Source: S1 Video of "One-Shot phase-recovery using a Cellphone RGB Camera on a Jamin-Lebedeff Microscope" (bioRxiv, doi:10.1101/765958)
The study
The authors fit an old Jamin-Lebedeff interference microscope with 3D-printed parts and a cellphone camera. Optical path difference (OPD, closely related to dry mass per area) appears as interference colour. They compute OPD from each colour image, using a colour look-up table calibrated on a glass fibre.

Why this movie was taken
To try two reconstruction methods on live video. The sample is an unlabelled rotifer moving freely in filtered pond water; the paper does not say which object in the frame is the rotifer. Left: raw colour frame. Middle: minimal-norm solution, each pixel matched alone to the nearest table colour. Right: gradient descent with total-variation (TV) regularization, which penalizes OPD jumps between neighbouring pixels. In the middle and right panels grey level is computed OPD (unit not printed); grey bars can differ between panels and frames. Each frame is processed separately. The technique can also produce a shifted, foggy ghost image of an object. Recorded at 30 frames per second; axes are in pixels, with no clock or scale bar.

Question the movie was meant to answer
How do the two computed OPD maps compare with the raw image and with each other as the sample moves?

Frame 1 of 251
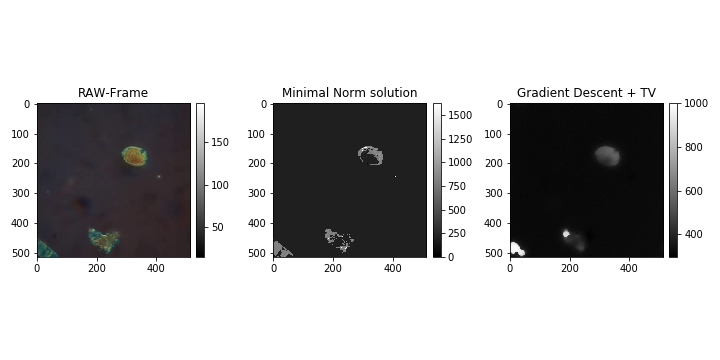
The paper calls its sample a rotifer, a tiny animal of roughly a thousand cells that in general swims and feeds with a ciliated crown. The compact oval body here looks more like a single cell, probably a hypotrich ciliate of the Euplotes type. A short tuft projects from one end, as feeding membranelles might, and a pale pit indents the flank near the other; in a related freshwater Euplotes the contractile vacuole lies at the right rear [PMC9109319]. A rigid-bodied rotifer cannot be excluded from one still, and one frame cannot show what moves. The ragged clump and the piece at the corner look more like detritus or algal aggregates.

Tissue rich in protein and lipid slows light more than water does, so OPD through the body reflects its thickness and its dry mass per area. The two maps disagree about the same body. Pixel-by-pixel matching leaves a rim, a filled patch beside the pit and a core assigned the background value, an implausible hollow given the granular raw image and probably a colour ambiguity. TV regularization gives a continuous body near 500–600, more plausible for solid cytoplasm, but smooths away internal structure and saturates the corner piece.

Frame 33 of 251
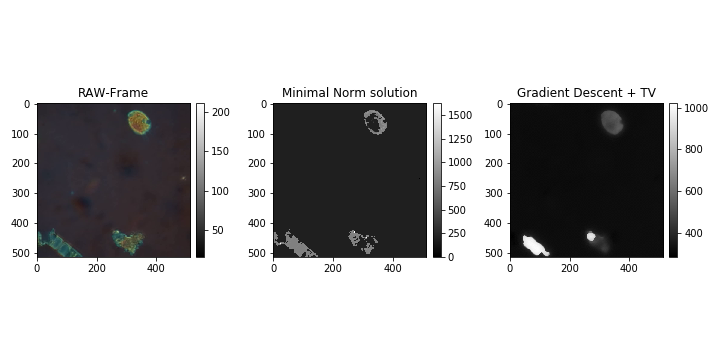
The oval body moves under its own power, runs forward, side-steps and runs again. It first advances tufted end first at about two body lengths per second. It then stops, pivots roughly 60° clockwise in under 0.3 s while slipping about a third of a body length to its right, and sets off on the new heading. A brief recoil and turn like this resembles a ciliate's avoiding reaction. Relative to the clump, corner piece and a distant speck it gains about one and a half body lengths. Those three hold still at first, then shift together without rotating, which suggests stage movement.

Fine bristles fan out from the rear, away from the tuft, as the cirri of a hypotrich do, and the outline stays rigid, so cirri rather than body bending probably drive it. The pale pit stays on the right rear flank through the turn, so the body pivots without rolling.

The corner piece, now more exposed, shows box-like units in a row, so a filamentous alga or plant fragment is likelier than detritus.

Minimal norm fills the paler right rear and leaves the left side at background; the borders flicker, but the pattern turns with the body, so it follows interference colour. TV keeps one continuous body near 500–600.

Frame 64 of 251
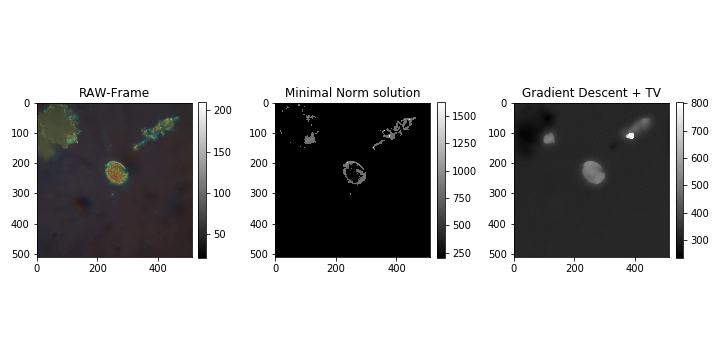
The cell keeps running for another second, tufted end leading and nearly along its long axis, at roughly 1.3 body lengths per second against its surroundings. It first gains ground while the clump and filament almost stop. Then all the debris slides away together in the opposite direction, bringing in a large ragged mass and an elongated strand, while the cell falls back less than they do. It has advanced about 1.4 body lengths while the stage, probably tracking it, moves. Rear bristles show at several moments and the rigid outline persists, so cirral beating remains likelier than body bending. The pale pit keeps its place on the right rear flank, so the cell shows the same face throughout and does not roll; it probably creeps along a surface.

TV erases the rear half of the body for about a fifth of a second, then restores it between consecutive frames. That is too fast for real mass change. The raw rear also dulls then, as it passes a dark smudge that stays fixed in the field, so uneven illumination or dirt probably misleads the colour match. Both maps also leave most of the ragged mass at or below background OPD, implausible for organic material.

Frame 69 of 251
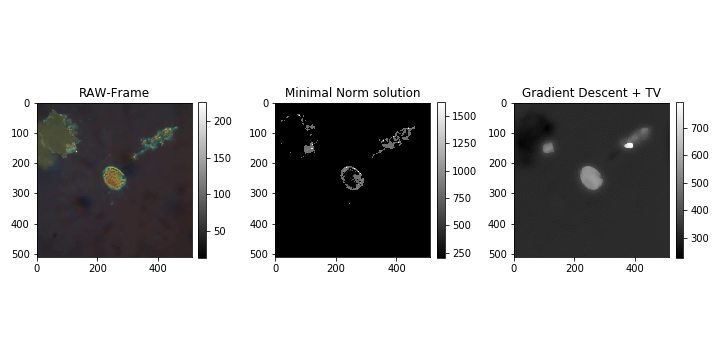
The cell keeps creeping through this sixth of a second, without a visible turn or change of outline. The ragged mass, the strand and a small speck behind it all drift the same way, fast at first and then slowing, as a stage adjustment dying away would produce. The cell is carried less far and almost holds position in the field by the end. Relative to the debris it has gained roughly a sixth of a body length, close to one body length per second, with its tufted end leading. Several fine bristles spread from its rear end into the water. Stiff rear bristles on a rigid oval body fit the cirri of a hypotrich ciliate better than a rotifer's ciliated crown, although individual strokes cannot be followed.

Minimal norm again fills the right rear side and leaves the left side hollow. The edges of the filled area change between frames while the raw body barely does, so this is not cytoplasm rearranging. Its apparent background brightening is only the grey scale starting at zero in some frames. TV now holds the body continuous near 550–600, yet still shows most of the ragged mass at or below background.

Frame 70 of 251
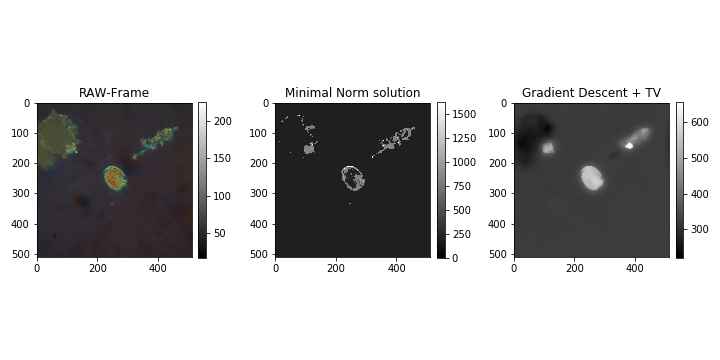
The swimmer does not visibly change position, heading or outline in this single thirtieth of a second, and the ragged mass, strand and trailing speck also hold still. At the roughly one body length per second estimated earlier, ciliary thrust would carry it only about a thirtieth of its length, too little to judge here. The stillness therefore does not show that it has stopped, but it does fit the drift of the surroundings having died away.

The computed changes are not biological. Minimal norm redraws small patches inside the body, while its paler background again reflects a grey scale starting at zero. In the TV map the swimmer looks brighter only because the scale's maximum falls from nearly 800 to about 650; its OPD stays near 600. The strand's brightest spot does drop by over 100 units, yet the raw strand looks the same. Inert material could hardly lose that much mass so quickly, so this peak value is probably unstable reconstruction.

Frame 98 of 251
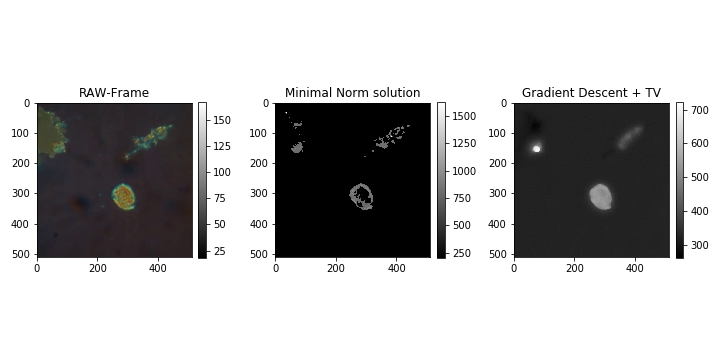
The cell side-steps twice. After a brief pause it swings roughly 80° clockwise in about a quarter of a second while being displaced about half a body length to its right, then runs a little, slows, and repeats the same manoeuvre over the next third of a second. In both it slips sideways and slightly backward relative to its tufted end, so it is shoving itself aside rather than steering a forward run. Uneven or partly reversed beating of cirri and membranelles would do this. In ciliates such as Paramecium, brief backward swimming is the usual response to an obstacle [PMC4052044], but nothing visible blocks this cell.

The pale pit stays on the right rear flank through both turns, so the cell does not roll. Near the end it fades within about a fifth of a second to a faint patch. A contractile vacuole expelling its water could do that; tilt or focus could too.

In the last third of a second cell and debris shift the same way; the mass moves farther than the strand, so water flow may add to stage movement. TV keeps the body near 550–600, its dimming reflecting a wider scale. The strand's peak has vanished and one on the mass now exceeds 700, supporting unstable reconstruction. Minimal norm keeps its left side hollow.

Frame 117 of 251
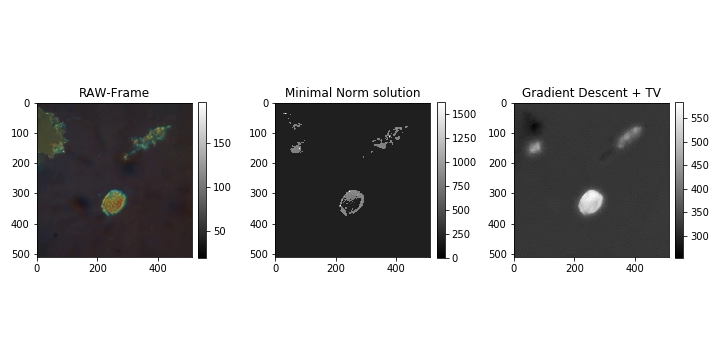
The cell slows and keeps turning clockwise almost on the spot. In about 0.6 s its long axis swings some 70°, faster in the second half, while it advances less than half a body length, much of that sideways to its right, and the mass and strand stay nearly still. This continues the side-stepping at lower speed, as if thrust were still uneven between its two sides. The hooked lip stays at the front and its tuft flicks out at times, probably feeding membranelles beating, while bristles, probably cirri, reappear at the opposite end. The faint patch left by the pale pit stays at the right rear, so this is an in-plane turn, not a roll. Front and rear ciliature of different kinds supports a hypotrich ciliate over a rotifer.

TV holds the body near 550–570; it looks brighter because the scale maximum drops below 600. The mass's peak above 700 flickers off and on within about a tenth of a second before disappearing, and a matching spot flashes on the strand, although both look unchanged in the raw image. Minimal norm still fills the right rear and empties the left.

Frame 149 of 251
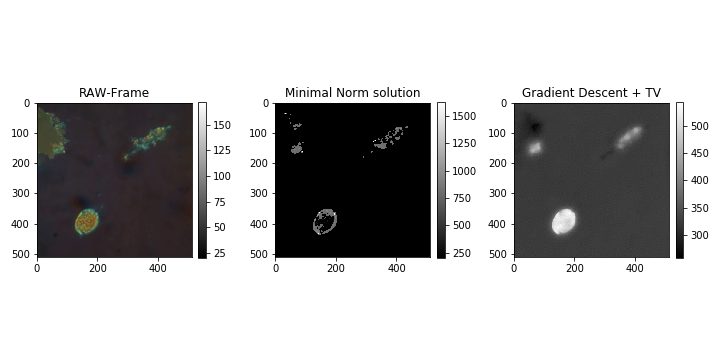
The cell leaves its turn and runs forward, covering roughly 1.2 body lengths in just over a second. The mass and strand hold still, so nearly all of this is its own propulsion. It first slips a little to its right, then moves in line with its long axis, peaks near 1.6 body lengths per second in the middle and slows again by the end, with hardly any change of heading. The hooked lip leads and fine bristles trail from the other end, so the lip marks the front and the bristles are probably rear cirri. With the turning asymmetry gone, beating on the two sides has probably become balanced. The cell keeps the same face toward the viewer for the whole run. Freely swimming Euplotes may rotate about the long axis, while crawling ones do not need to [PMC9109319], so creeping along the slide or coverslip is likelier than open swimming.

TV's peak, which lies in the cell, falls gradually from about 580 to 545 while the raw body looks much the same. Losing that much mass in a second is implausible; slight tilting, focus or reconstruction could lower it. Minimal norm still leaves the left side hollow.

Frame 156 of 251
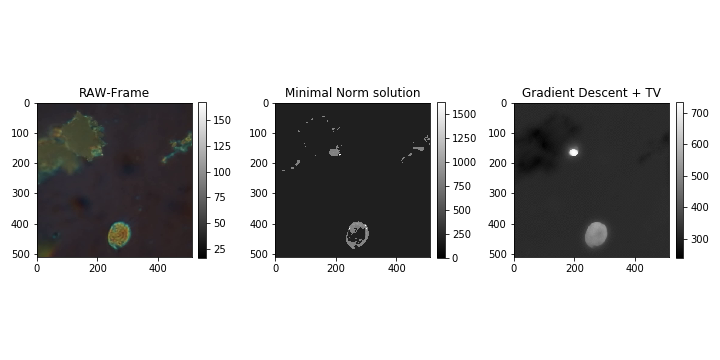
The cell speeds up again, running lip first, while the whole scene is carried past it. For the first few frames everything nearly holds still; then the mass and strand sweep along together by almost equal amounts without rotating, so a stage shift is likelier than uneven flow. The cell goes with them but gains roughly 0.4 of a body length on the debris in under a quarter of a second, close to two body lengths per second and almost exactly along its long axis. Its heading changes by only about 10–15°. Bristles, probably the rear cirri, still trail behind, and the same face stays toward the viewer. Sharing the sweep with the debris also fits a cell creeping on the moving slide, though water carried with the slide would do the same.

TV keeps the body near 520–570, while a peak above 700 flashes on the strand and then on the mass. The strand's broader signal fades to background although its remaining raw image persists: reconstruction failure, not lost material. Minimal norm still hollows the left side.

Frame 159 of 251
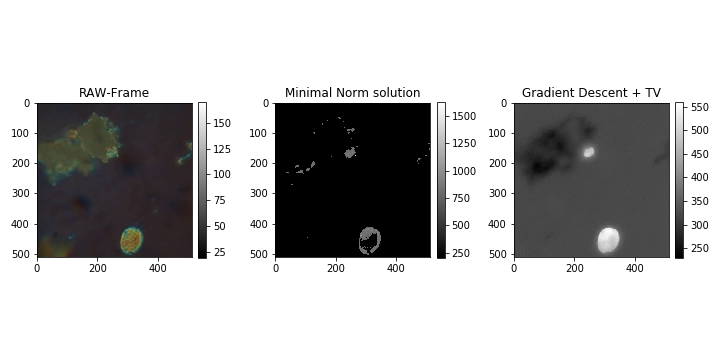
The cell keeps running along its long axis, lip first, while the scene carries it sideways. The mass and strand slide together in nearly the same direction, slowing with each frame, as a stage movement running down would do. The cell is carried less far and slips sideways to that drift, gaining roughly a fifth of a body length on the debris in a tenth of a second. That is about two body lengths per second, much as just before, though the distance is short. Heading and outline hold and the bristles, probably cirri, trail from the rear, so balanced forward beating of the cirri is likely, although no single stroke can be followed.

TV keeps the body near 550; it looks brighter because the mass's peak, above 700 at first, drops to about 500 and narrows the scale. The mass looks unchanged in the raw image, so this is reconstruction failing again, not lost material. Minimal norm fills the right rear but still hollows the left side.

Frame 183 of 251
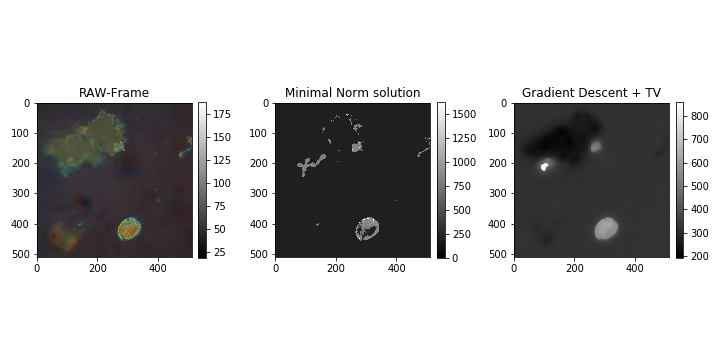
The cell nearly stalls, then backs off and side-steps. Measured against the ragged mass, it creeps about a fifth of a body length forward in the first 0.4 s, then moves about a third of a body length in the next 0.4 s, near 0.8 body lengths per second, mostly to its right and partly backward. Its path therefore bends well over 90° while the long axis swings only about 30°, clockwise. The lip is still the front and the bristled end still the rear, so this is a reversal of thrust, not a change of leading end. Reversed or uneven beating of the cirri would do it, as in ciliate avoiding reactions, but no obstacle or stimulus is visible. The reversal begins near a brief debris shift, probably a stage adjustment, which may or may not have disturbed the cell. An earlier debris shift is the tail of the previous stage movement.

TV keeps the body continuous near 550–600; it dims because a peak above 800 flashes on the little-changed mass. Minimal norm still fills the right rear and hollows the left side.

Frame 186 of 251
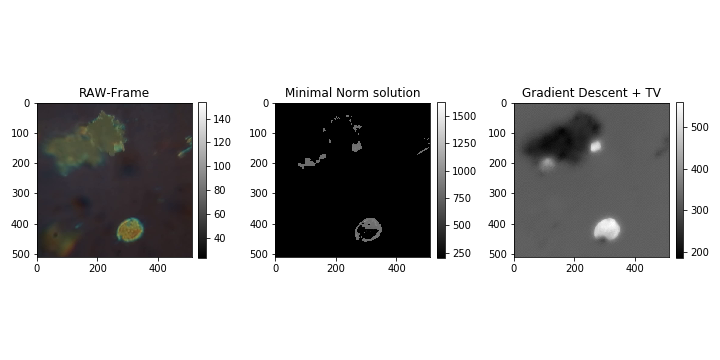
The cell pivots a little further clockwise while barely advancing, so its cirri are probably still pushing unevenly. In a tenth of a second its long axis swings roughly 10–15°, while it shifts less than a tenth of a body length. The mass and strand stay still, so the pivot is its own. Fine bristles, probably cirri, are clear at the rear and others spread near the lip, and they change position from frame to frame, which suggests active beating. Two groups of stiff appendages on a rigid oval body fit a hypotrich ciliate better than a rotifer.

In the last frame TV cuts a bite from the left flank toward the front, dark enough to fall below background, yet the raw outline remains closed there and minimal norm keeps its rim. This is probably lost signal, not an opening mouth. TV's peak on the mass also rises to about 900, then collapses below 560, making the body look brighter although its OPD probably drops slightly. The raw maximum falls at the same moment, from above 200 to about 150, so altered exposure, sharpness or video compression may trigger some of these failures.

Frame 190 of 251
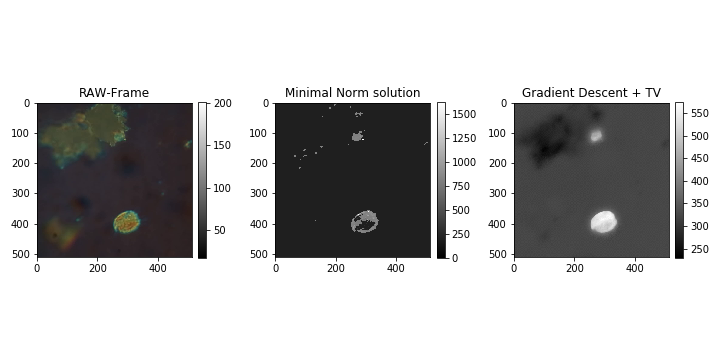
The cell finishes its pivot and starts forward again, so the beating of its cirri is probably becoming balanced. Its heading swings by less than 10° and settles. The ragged mass shifts in two short jerks separated by a near pause, as stage adjustments would produce, and carries the scene along. The cell shares much of that shift but slips sideways to it, along its own long axis and lip first. It gains perhaps 0.15–0.2 of a body length in 0.13 s, a little over one body length per second, though so short a distance is only a rough measure. Bristles at the rear and beside the lip remain visible, probably cirri and membranelles.

TV's bite in the body closes within one thirtieth of a second, too fast for cytoplasm to refill and confirming lost signal. The raw maximum returns to about 200 in that same frame, supporting the suspected link to image quality. A TV peak on the mass vanishes then too. Minimal norm still hollows the left side.

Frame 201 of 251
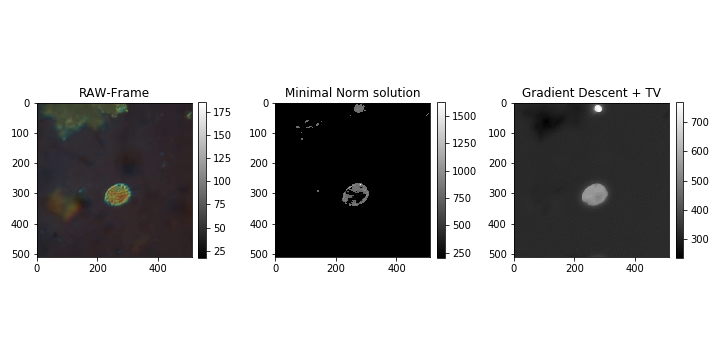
The cell gets under way again after its pivot, with its cirri probably beating in balance. Measured against the ragged mass, it gains roughly 0.4 of a body length in about 0.37 s, close to one body length per second. It travels within about 20° of its long axis, which turns only slightly, lip first with the bristles trailing, so it is moving forward again after its reversal. The mass and a blurred patch shift together, fast at first and then slower, so most of its movement across the field is probably a stage adjustment. The same face stays toward the viewer, as expected of a flattened hypotrich creeping on a surface.

TV keeps the body continuous near 550–580 and shows a slightly lower patch inside it in several later frames. This could be a real internal region; minimal norm, which keeps only its left side and front hollow, cannot confirm it. The final dimming reflects a peak near 770 flashing on the mass. The raw maximum slips only slightly, so the suspected image-quality link does not readily explain this failure.

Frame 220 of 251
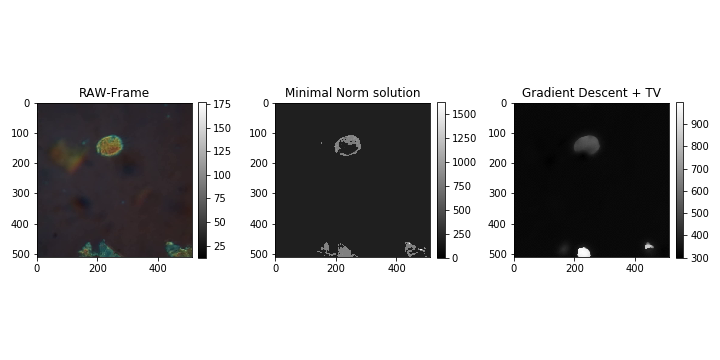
The cell makes a short advance, then nearly stalls while turning slightly clockwise, so its thrust has probably weakened or become uneven again. Measured against a nearby speck, it gains about 0.3 of a body length in the first third of a second, lip first, then about half that, mostly sideways to its right. Its heading swings by only about 15° overall. The speck and a blurred patch move together, slowly at first and then faster, so most of its later movement across the field is probably a stage adjustment. This carries the ragged mass out and brings the box-celled filament and the clump from the opening seconds back into view.

TV holds the body near 550–580, then cuts its left flank below background and has only partly restored it by the end. The raw outline stays closed, so this is lost signal. The rear lies beside the fixed dark smudge at that moment, which may contribute. The raw maximum hardly falls at the cut, weakening the suspected image-quality link. The lower internal patch also fades, so it is not a dependable organelle. A peak near 1000 on the returning filament explains the final dimming; the filament read that high earlier too, so this value is repeatable.

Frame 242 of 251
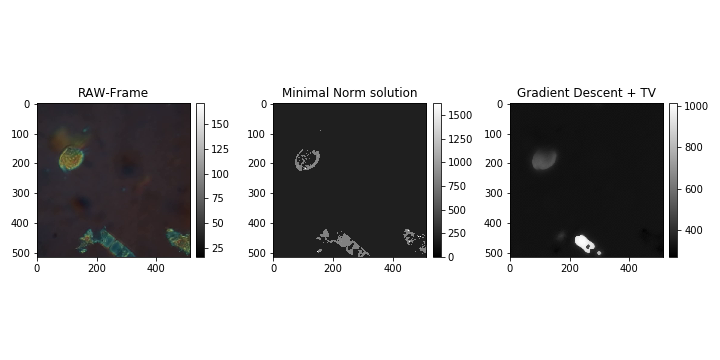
The cell breaks out of its near-stall into the fastest run measured so far, so its cirri are probably beating strongly and in balance. In the first quarter second it gains only about 0.3 of a body length on the debris, while a slowing stage movement carries the scene along. The filament then stands still, yet over the next half second the cell covers about 1.5 body lengths, near three per second. It runs lip first with bristles streaming behind, swinging about 30° to its left and then most of the way back.

The cell crosses the blurred patch without visible deflection, so the two probably lie at different depths. Where they overlap, the raw rim turns from bright to dark and the interior dulls, and the TV signal fades first on the right front, facing the patch, then on the right rear as the patch is left behind. Overlapping optical paths probably alter the interference colour there; cytoplasm is unlikely to be lost, since the raw outline persists. Minimal norm also breaks the rim. Unlike the earlier flashes, TV's peak near 1000 on the filament persists, though only in part of it.

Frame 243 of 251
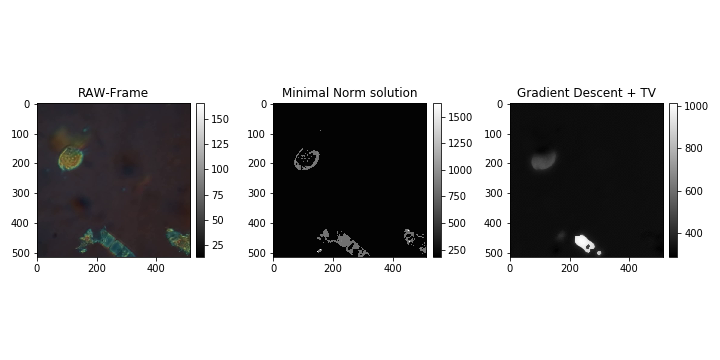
The cell has probably eased off its fast run, its cirri beating more weakly or its course changing. At the roughly three body lengths per second measured earlier, it should gain about a tenth of a body length in one thirtieth of a second. Instead it shifts by only about 0.02–0.04, near the limit of detection, while the filament and neighbouring debris stay still. One interval cannot establish a speed, and outline and heading barely change. Bristles, probably the rear cirri, still project from the end away from the lip.

TV erases more of the body on the side facing the blurred patch, leaving a half-moon, although the raw outline remains closed and its granular interior is still visible. Cytoplasm could not vanish this fast; the patch overlapping the light path remains the likelier cause. Minimal norm thins the scattered core signal, again without matching raw change, and its darker background only reflects a scale no longer starting at zero. TV's peak near 1000 on the filament persists.

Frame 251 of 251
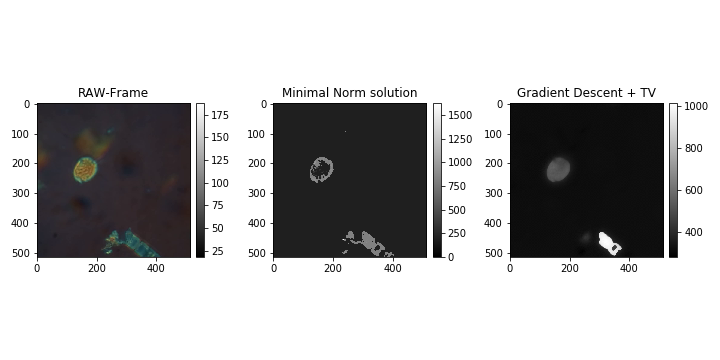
The cell keeps running, so the easing inferred over one frame was no stall. Against the debris it gains about half a body length in 0.27 s, close to two body lengths per second and slower than its fastest run. It travels along its long axis, lip first, while its heading swings about 20° to its left. The filament, speck and blurred patch accelerate together the other way across its path, so a stage adjustment probably carries the scene. A rigid oval body with a tufted front, bristled rear and pale spot on the right rear, never seen to roll, makes a Euplotes-like ciliate far likelier than a rotifer, although the species is not identifiable.

As the cell draws away from the patch, TV restores the half-moon to a whole body within about a tenth of a second, near 550–600 on an almost unchanged scale. Minimal norm closes its rim too. Recovery on separation supports optical overlap over lost cytoplasm, though the core stays largely hollow in minimal norm despite a granular raw interior. TV follows the moving body more plausibly, but neither map measures its dry mass dependably.

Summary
The moving body, which the paper's title for the sample would make the rotifer, is more likely a hypotrich ciliate of the Euplotes type. It is a rigid oval with a hooked, tufted lip at the front, fine bristles (probably cirri) fanning from the rear, and a pale spot on the right rear flank, where a freshwater Euplotes has its contractile vacuole [PMC9109319]. It shows the same face for all 8 s and never rolls, so it probably creeps along a surface. Measured against debris, it runs forward at about one to two body lengths per second, lip first, and interrupts its runs with turns, the large ones all clockwise. It side-steps at 0.3–0.5 s, twice more at 2.4–2.6 s and 2.9–3.2 s (about 80° each, half a body length to its right), and turns slowly until 3.9 s. It runs on to 5.3 s, backs and slips right by 6.1 s, creeps forward, nearly stalls by 7.3 s, then makes its fastest run, near three body lengths per second (7.6–8.0 s), easing to about two. Probable stage shifts explain much of its remaining movement across the field, and late on they bring the opening filament and clump back into view.

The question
The movie answers partly. TV usually gives a continuous body near 550–600 (frames 70, 159, 201, 251), closer to the filled, granular raw cell. Minimal norm keeps the rim and usually fills the right rear side but leaves the left side and much of the front core at background. Its borders flicker, yet the pattern turns with the body, so it reflects interference colour, probably ambiguous there, rather than pure noise. TV smooths away internal structure and can fail badly: it loses the rear as the cell passes a fixed dark smudge (frames 58–63), bites into the left flank (frames 186, 215–221), leaves a half-moon where a blurred patch overlaps (frame 243, restored by 251), and flashes short-lived peaks on the strand and mass. Its reading near 1000 on the filament returns when the filament does, so that value is repeatable, though not shown to be right. Both maps leave most of the ragged mass at or below background (frames 70, 159). Cytoplasm should raise OPD throughout, so the fast losses reflect reconstruction, not changing mass. Without an independent OPD measurement, the movie shows which map is more plausible, not which is accurate.

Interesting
1. The large turns all go clockwise in this view, with the cell slipping to its right and slightly backward. This could be a ciliate side-stepping or avoiding reaction, biased by the uneven arrangement of cirri and membranelles. The pattern is fairly certain in this one cell; its cause, and whether stage jerks provoke it, are guesses. High-speed imaging of the cirri and tracking of many cells with controlled taps would test it.

2. The pale pit on the right rear fades to a faint patch within about a fifth of a second near 3.2 s and does not visibly reopen. It may be a contractile vacuole expelling water; in one freshwater Euplotes it pulsates about every 35 s [PMC9109319]. Tilt or focus could also hide it. Confidence is low. A recording of several minutes, with the medium's osmolarity changed, would show whether it refills in a regular cycle.

3. The ragged mass looks substantial, yet reads at or below background, in its sharp and blurred parts alike. Algal pigment or biofilm may absorb light and mislead the colour table; OPD beyond the table's unambiguous range could do the same. The mismatch is clear, the cause a guess. Chlorophyll autofluorescence, absorption spectra and quantitative phase imaging of the same mass would distinguish these.

